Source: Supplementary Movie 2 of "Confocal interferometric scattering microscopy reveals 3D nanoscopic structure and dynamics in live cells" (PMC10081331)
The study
The authors adapt a commercial confocal laser scanning microscope to detect 445 nm light scattered by cell structures interfering with light reflected from the cover glass. They use it to image several structures in live cells without relying on fluorescence.

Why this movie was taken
It is the time-lapse of endoplasmic reticulum (ER) tubules. A live COS-7 cell (African green monkey kidney), transfected with ER-EGFP, was imaged at 37 °C at 4 Hz (about 0.25 s per image) with an active focus lock. ER fluorescence was recorded simultaneously, but the frames seen are a single greyscale C-iSCAT panel, background corrected. Grey level is interferometric contrast, darker or brighter than background; it depends on an object's scattering strength and its height, so brightness is not amount of a marker. The method is not specific to ER: other structures also appear and are not labelled. No clock is printed. Scale bar 1 µm.

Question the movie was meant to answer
How are the ER tubules arranged, and how far does that arrangement stay the same or differ over time and between regions?

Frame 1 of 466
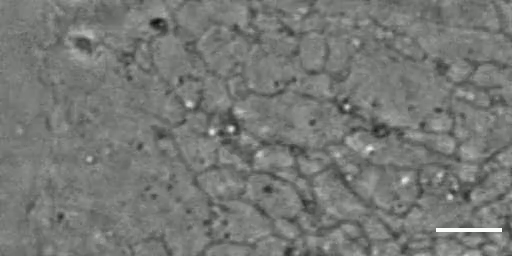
The peripheral ER of this COS-7 cell lies close to the cover glass as a net of membrane tubules, joined mostly at three-way junctions around patches of cytosol. From other work, reticulons hold the tubule membrane in its high curvature, atlastin GTPases fuse tubules into junctions and are needed to maintain the net [PMC5021524], and motors or growing microtubule tips pull out new branches [PMC7090928]. Ring closure, junction sliding and tubule retraction then keep remodelling a lumen that remains continuous, spreading calcium stores, lipids and proteins through the cell. Imaging at about four frames per second should show which links persist and which are rebuilt.

At this moment the net is well developed but uneven. Thin dark lines, most likely tubules, enclose meshes from a few tenths of a micrometre across to a large oval one about 1.6 µm long, tightest toward the lower right. On the left, few tubules are resolved: the ER may be sparse there, perhaps nearer the cell edge, or lie at a height that gives little contrast. Compact dark and bright spots, some beside tubules and some within meshes, are probably vesicles, endosomes or other small organelles; their opposite contrast may reflect height as much as identity. A single frame cannot yet show which parts are stable.

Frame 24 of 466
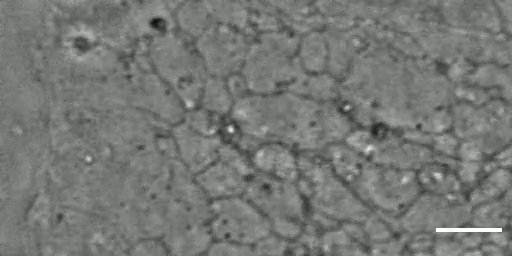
Over about six seconds the tubular ER keeps its overall framework but rebuilds individual links within it. Near the centre, a short cross-bridge joined to a long oblique tubule lets go at its far end within about two seconds. Its path empties by about three seconds, and two neighbouring meshes open into one. The freed tubule stays attached to the oblique one, swings up by about a quarter of a micrometre and ends as a small hook inside the opened mesh. That movement favours true detachment over a tilt out of focus. Just below, two converging tubules draw into a single strand ending at a dense, elongated node, within about one and a half seconds. This closes the narrow mesh between them, probably by zippering or fusion. The small mesh beside them changes from boxy to rounded, as expected if membrane tension shortens its borders once the pulls at its corners change.

The oval mesh above and the large open mesh to its right persist, as do most compact organelles, so turnover is local. One bright particle beside the central cluster fades within seconds, having moved away or changed height.

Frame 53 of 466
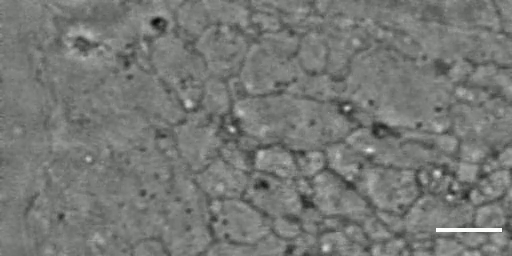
The ER restores the link it had just lost. The hook left on the oblique tubule fades within about half a second. A straight bridge then runs from that tubule back toward the floor of the neighbouring rounded mesh, reaching it by about one and a half seconds and enclosing a small polygonal mesh. The freed tubule probably swung back and fused, plausibly through atlastin. The bridge's upper junction then slides about 0.15 µm along the oblique tubule over two seconds, which a mere return to focus would not explain. The dense node below shortens into a compact patch, which suggests membrane gathered at a junction.

At the edge of the dense net, a dark rod emerges from a tubule junction within about a second, stays joined to it for about two more, then leaves it and moves into the sparse side. Its leading end covers about 1.7 µm in five seconds with pauses, at up to about 0.6 µm per second, before becoming too faint to follow. This fits motor-driven transport along a microtubule. Whether it is a drawn-out ER tubule or another elongated organelle is unclear. The large oval mesh persists.

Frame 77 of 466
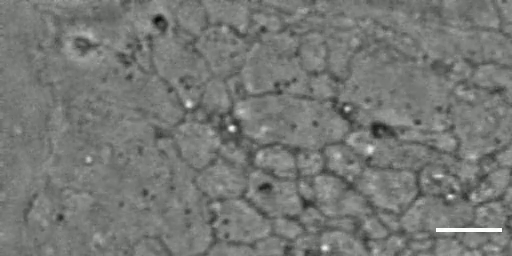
The ER gains a link at the left of the net during these six seconds. A tubule becomes clear between the branch point beside the thickened left-hand junction and the particle cluster at the oval mesh's left end. It strengthens over about four seconds and then holds, closing the top of the polygonal mesh below. A fainter oblique link nearby may have swung into this position; growth or settling toward the glass could look similar.

Elsewhere the links hold, so the restored cross-bridge is more than a passing contact. It keeps the small polygonal mesh closed throughout, and the dense node below it stays at the same meeting point, as expected of a junction held by several tubules. A thickened patch on a tubule just below the node also stays.

A small dark particle is inside the polygonal mesh from the start. It shifts by about 0.15 µm within three seconds but never leaves, so it may be a vesicle confined or tethered by the surrounding tubules. The small square mesh beside the spot-rich cluster and the large oval mesh keep their walls.

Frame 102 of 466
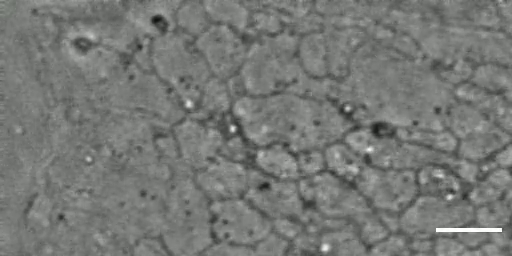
The ER holds its framework while a short projection comes and goes inside the middle of the three small meshes below the large oval one. A dark finger reaches from that mesh's ceiling toward its centre within about one to two seconds, lasts about four seconds, then shortens to a spot. It may be a tubule sprout that failed to reach the opposite wall, or a small organelle passing beside the ceiling. The restored cross-bridge that forms this mesh's floor stays as distinct as before, and the dense node below it holds, so both behave as stable fused junctions.

Above the large oval mesh, a small rounded mesh widens downward by about 0.1 µm until it shares an almost continuous floor with its neighbour. Junctions sliding under membrane tension would do this without new fusion.

At the sparse margin, the small box-like mesh beside the thickened left-hand junction keeps its two side walls. Its floor is too faint to say whether the box is closed. The oval mesh and its organelles also persist, so a stable framework carries short-lived projections.

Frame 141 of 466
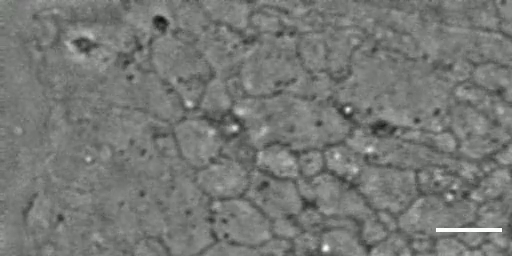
Over about ten seconds the ER keeps its central framework while links toward the upper part of the net weaken. The row of three small meshes under the large oval mesh holds its junctions, and the dense node stays star-shaped where several tubules meet. Balanced pulls from fused tubules would keep it there.

Above, the rounded mesh beside the oval one's upper left keeps its outline for most of the interval. Its lower walls then become hard to trace in the last few seconds, having retracted or risen from the glass. The weakening is local: the large dark organelle to the right of the oval mesh and the strong side wall of the left-hand box mesh keep a steady contrast throughout. A shift of the whole cell or focus is therefore an unlikely cause.

A spot or short hook keeps changing position inside the middle small mesh. Its recurrence favours a confined or tethered vesicle over a single failed sprout, although repeated sprouting remains possible.

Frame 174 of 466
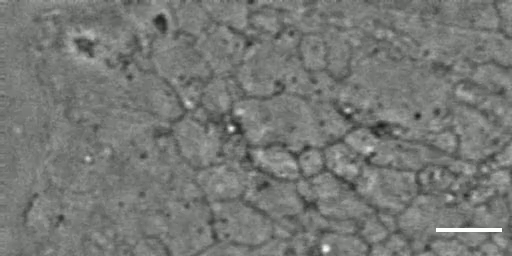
The ER begins to extend into the sparse side in the last two seconds of this interval. A straight, thin strand becomes clear at the net's left edge and reaches about half a micrometre outward. It lies on the line taken earlier by the dark rod that left the net. A shared microtubule track would explain this: from other work, ER tubules in cultured cells most often extend by sliding along existing microtubules [PMC7090928].

The three small meshes below the large oval one stay joined, and the star-shaped node beneath them holds. The middle mesh ends rounder, as expected if line tension in its tubules shortens its border. Its inner spot becomes hard to see, which fits a vesicle leaving or changing height. Dense material appears repeatedly along the ceiling and at the junction of the left and middle meshes, possibly an organelle or locally gathered membrane.

Around the polygonal mesh to the left, the ceiling grows more distinct while the floor and lower left wall weaken. These opposite changes argue against one shared focus shift. The rounded mesh above the oval one's left end is traceable again, so its earlier fading need not have been retraction.

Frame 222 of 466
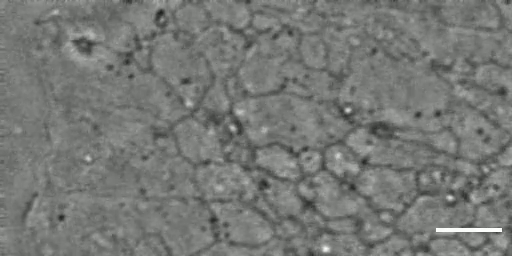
The ER adds two links over these 12 seconds. In the mesh left of the star-shaped node, a new strand appears within about one to three seconds. It runs from the dark organelle down to the lower junction, about 0.15 µm beside an existing oblique tubule, and it stays. A tubule growing along its neighbour or peeling away from it would do this.

On the sparse side, the strand that had just left the net is traceable for about 0.9 µm by two to three seconds. By about nine seconds it runs farther, toward a faint line already present. Appearing first at the net and later farther out favours an ER tubule extending along a microtubule over a fibre settling into focus all at once.

The three joined meshes and the star-shaped node hold. The wall of the small pocket above the node bends like a hook but does not weaken. The middle mesh's inner spot repeatedly returns, so its earlier fading probably reflected height, which favours a confined or tethered organelle. To the left of the large oval mesh, a rounded compartment becomes a clear triangle, as expected if junctions slide and tension straightens the links.

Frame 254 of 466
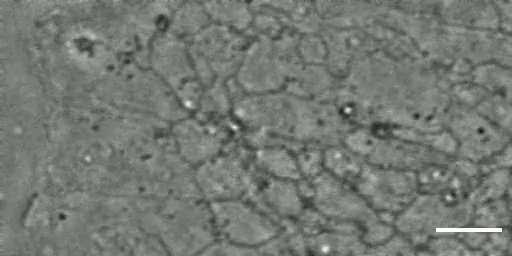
The ER adds a link inside its most persistent mesh. A dark, nearly straight strand appears at the left of the large oval mesh, just above its floor, about 1.5 seconds into the interval. Its front then advances about 0.6 µm in under three seconds, some 0.2 µm per second, and a fainter part later reaches the mesh's right end. An advancing front favours tubule growth over a strand settling into focus, though fusion at both ends is not resolved.

At the upper left, a second wall appears about 0.2 µm beside the wall between two large meshes, strengthening over three to six seconds. The original wall stays, so the two now enclose a narrow, elongated mesh. A new tubule may have grown beside the old one, or a wall made of two closely paired tubules may have unzipped.

Below, the small pocket above the star-shaped node stays enclosed and its right wall becomes firmer. The middle mesh narrows toward its base while its inner spot shifts upward, still confined. The mesh to the right of the node keeps its floor, and the node itself holds.

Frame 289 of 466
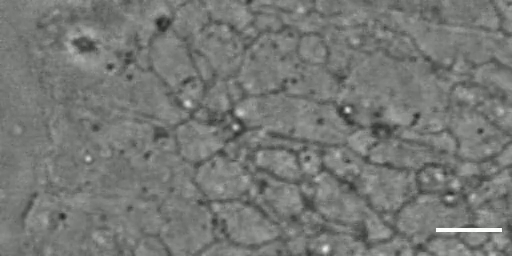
The ER keeps both links it recently gained. The strand above the large oval mesh's floor stays visible through these nine seconds as a long, nearly straight line toward the right end, while its right half drifts slightly toward the floor. This persistence favours a tubule over a passing organelle, though its end junctions remain unresolved. The second wall at the upper left also holds, so the narrow mesh beside it is not a flicker.

To the right, tubules outline a closed polygon around the spot-rich cluster, and its walls hold with only small changes in contrast. Below the star-shaped node's right-hand mesh, a rounded pocket becomes triangular within about three seconds and is boxy again about three seconds later. Altered pulls at its corners, soon relaxed, would reshape it this way.

Beside the large dark organelle, two small particles meet within about three seconds, stay together, then turn and lengthen as one body. They are probably tethered vesicles or endosomes moving together; fusion cannot be told from close contact. The oval mesh and node persist.

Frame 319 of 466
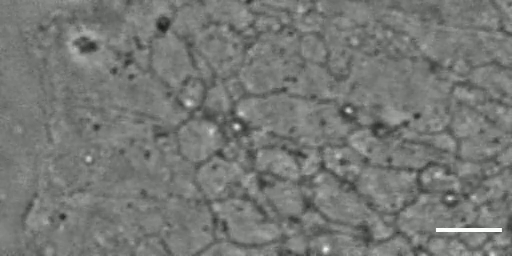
The ER keeps its framework for another 7.5 seconds while the strand inside the large oval mesh partly joins the floor beneath it. Its left segment stays distinct as a separate line. The right half meets the floor above the middle small mesh by about six seconds, and one straight line then continues toward the right end. Two tubules pulled together under tension could zipper or merge in this way, which shortens the total tubule length. Two tubules lying too close to resolve would look the same.

Below, the organelle in the middle small mesh moves up to its ceiling and meets dense material on the wall shared with the left mesh within about five to six seconds. By the end the interior spot is gone and an elongated body lies along that wall, so the organelle has probably docked against the ER.

Left of the oval mesh, a polygonal compartment rounds within about three seconds, as expected if line tension relaxes its border after junctions shift. The paired particles near the large dark organelle end as separate spots, which favours temporary contact over complete fusion. The star-shaped node persists.

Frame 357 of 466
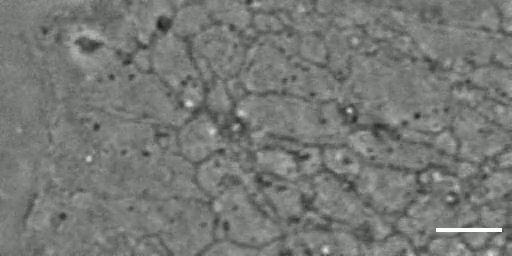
The ER adds links at its sparse margin while rearranging inner walls. Below the dark organelle near the haloed one, tubule segments that first met at a star-like spot extend into a chain bordering a small closed mesh. Branch growth and fusion could build this, although tubules settling toward the glass could look similar.

Left of the star-shaped node, an oblique tubule straightens and reaches farther upward by about six to eight seconds. The end of the wall between two neighbouring meshes moves with it by about a quarter of a micrometre, passes through a small loop, and its right part becomes hard to trace at the end. A junction probably slid along the tubule and then partly released.

Inside the large oval mesh, the left segment of the strand stays separate and its right half stays joined to the straightened floor, so the merger is more than a passing contact. The dense body on the wall of the middle small mesh stays put for over nine seconds, which supports docking or tethering. A small particle appears nearby within about three seconds and stays close to a dense patch, perhaps a tethered vesicle. The node persists with its arms splayed.

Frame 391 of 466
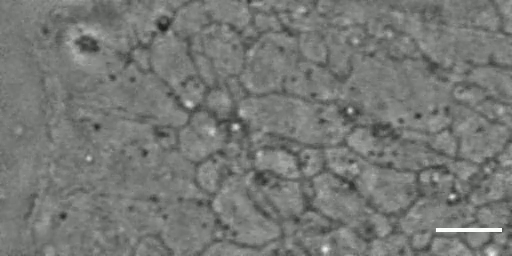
The ER moves a mesh boundary to the left of its star-shaped node over these 8.5 seconds. The wall between two neighbouring meshes, hard to trace before, is clear again but about 0.3 µm farther up at its right end. The lower mesh has grown at the expense of the upper one. Its earlier fading was therefore part of a real shift, probably a junction that slid and reattached, and not only a change of focus.

The node starts with splayed arms. Its two upper arms draw closer over the interval, from about 0.23 to 0.19 µm apart just above it, without fusing into one. The pocket above narrows but is not clearly lost. Sliding of a junction under changed tension would do this.

The dense body on the left wall of the middle small mesh shortens within about three seconds and becomes a compact spot inside the mesh, beside a curved wall. If this is the same organelle, its docking was temporary, or it turned relative to the glass. The triangular compartment beside the oval mesh rounds late, consistent with line tension. The oval mesh and its partly merged inner strand persist.

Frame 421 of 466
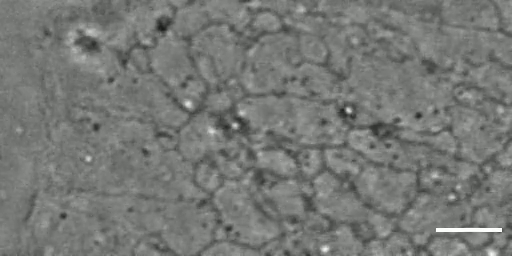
The ER keeps its central framework for another 7.5 seconds while material moves along and within its small meshes. On the wall between the left and middle meshes, dense material gathers by about 2.5 seconds, forms a smooth elongated body by five seconds, then becomes less distinct. Two small spots remain inside the middle mesh through most of this. More than one small body is therefore present here, one held against the ER and the others confined by it. This leaves it uncertain which of them formed the earlier wall body.

The star-shaped node persists. Its two upper arms stay close together, about 0.2 µm apart, with the pocket between them still resolved, so the narrowed shape holds without fusion. The enlarged mesh to its left keeps its new size, which supports a lasting junction shift.

Across the sparse region, the long, nearly straight strand that earlier extended from the net becomes somewhat more distinct along its middle stretch. It is already in place, so a small change in height is likelier than new growth. On the right, the arch of the polygon around the spot-rich cluster weakens while its side wall holds, so that change is local.

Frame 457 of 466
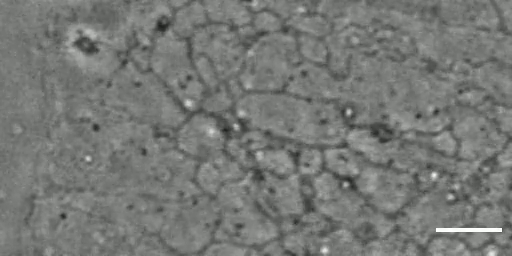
The ER keeps its large oval mesh over these nine seconds, while organelles move within a neighbouring mesh. Under the large dark organelle, three small particles hold their spacing for about 4.5 seconds. Then the upper two lose their separate positions as the organelle gains a lobe on that side, and the third ends near the mesh floor. They are probably vesicles docking against the organelle or the ER; fusion is not resolved.

Around the spot-rich cluster, one compact bright particle stands out from about 4.5 seconds. The cluster's wall weakens somewhat midway and recovers by the end, so the polygon stays closed.

Above the oval mesh, a wall strengthens gradually over the last four seconds and closes off a rounded compartment, either a new link or one settling into focus. The node's upper arms still run as two near-parallel strands.

Across the sparse region, the stretch of the long strand next to the net fades while its outer stretch stays traceable. A change in height of the whole strand would not do this; the strand may be loosening from the net, or only its near end may have lifted.

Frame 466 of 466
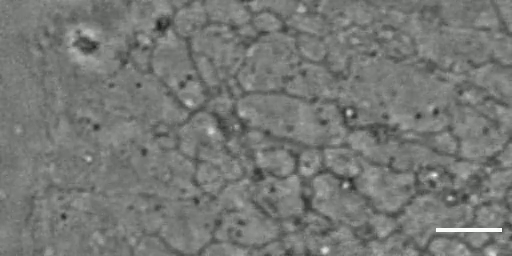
The ER around the spot-rich cluster keeps its outline through these two seconds. A thick, uneven border surrounds the bright particle, and the wall shared with the neighbouring mesh stays clear, so this part of the net is as stable here as the central meshes. The dark particle beside the lower bright one is present from the start and varies in contrast without leaving, probably a small organelle tethered to its neighbour or to the ER. The lobe on the large dark organelle becomes less distinct, although the organelle itself is not displaced.

The oval mesh and the node below the small meshes persist to the end. Over nearly two minutes, this cell therefore keeps much of its ER framework while individual links, junctions and enclosed organelles change locally. Several added tubules lasted: the second wall at the upper left, the strand left of the node and the partly merged strand inside the oval mesh. The sparse side gained a long single strand but never visibly fills with a comparable net. Some walls also faded and returned in place, so brief gaps alone cannot establish how often tubules detach or fuse.

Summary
The peripheral ER of this COS-7 cell is a net of tubules joined mostly at three-way junctions around patches of cytosol. From other work, curvature proteins shape the tubules, atlastin fuses them, and motors and microtubules pull branches, while membrane tension shortens links. Over about 116 s, this cell kept a framework and altered links within it. By about 3 s, a central bridge let go at one end and swung aside; it was back by about 8 s and then held. Two tubules converged on a dense node that lasted to the end. The large oval mesh, clear from the start, and the small meshes beneath it remained recognisable throughout. New links then appeared and stayed: one left of the oval mesh near 15 s, one left of the node near 45 s, and both a strand inside the oval mesh and a second upper-left wall near 57 to 61 s. From about 42 s a strand also extended from the net into the sparse side; its near end was fading by about 110 s. The right half of the oval mesh's strand joined the floor near 78 s. Left of the node, a mesh boundary shifted by about 0.3 µm between about 80 and 93 s.

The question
The movie answers this well for arrangement and partly for dynamics. The ER forms a polygonal net of unequal meshes, well developed through the centre and right and sparse on the left throughout. Frames 1, 102, 254, 357 and 466 show the large oval mesh and its smaller neighbours holding their relative places, while wall shapes and inner links differ. Frames 1 to 38 best show loss and return of a bridge; frames 177 to 186 and 228 to 245 best show lasting gains. Regions differ: the three small meshes, the node and the polygon around the spot-rich cluster persist, the mesh walls left of the node shift, and the sparse side gains only a single strand. Overall contrast stays steady, so general focus drift does not explain these changes, but a local change in height can still hide or reveal a tubule. True rates of fusion and detachment remain unresolved, because the fluorescence channel is not shown.

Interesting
First, a dark rod left the net near 7 s along a straight line, and about 35 s later a long strand extended from the net along the same line. Both may follow one microtubule. I am fairly confident of the shared path, less of its cause. Imaging labelled tubulin with the ER, and brief nocodazole treatment, would test it.

Second, small particles recur inside the middle small mesh from about 13 s to the end, so ER meshes may act as cages for vesicles or hold them at contact sites. Confidence is low to moderate, because identity and continuous tracks are lacking. Tracking labelled endosomes before and after acute ER-shape disruption could test confinement.

Third, new tubules repeatedly appear 0.15 to 0.25 µm beside an existing one and stay parallel to it, left of the node, at the upper left and inside the oval mesh. Tubules may grow along a shared track, or closely paired tubules may unzip. I am fairly confident of the pattern, not of the mechanism. Super-resolved ER-EGFP with labelled microtubules would separate the two.

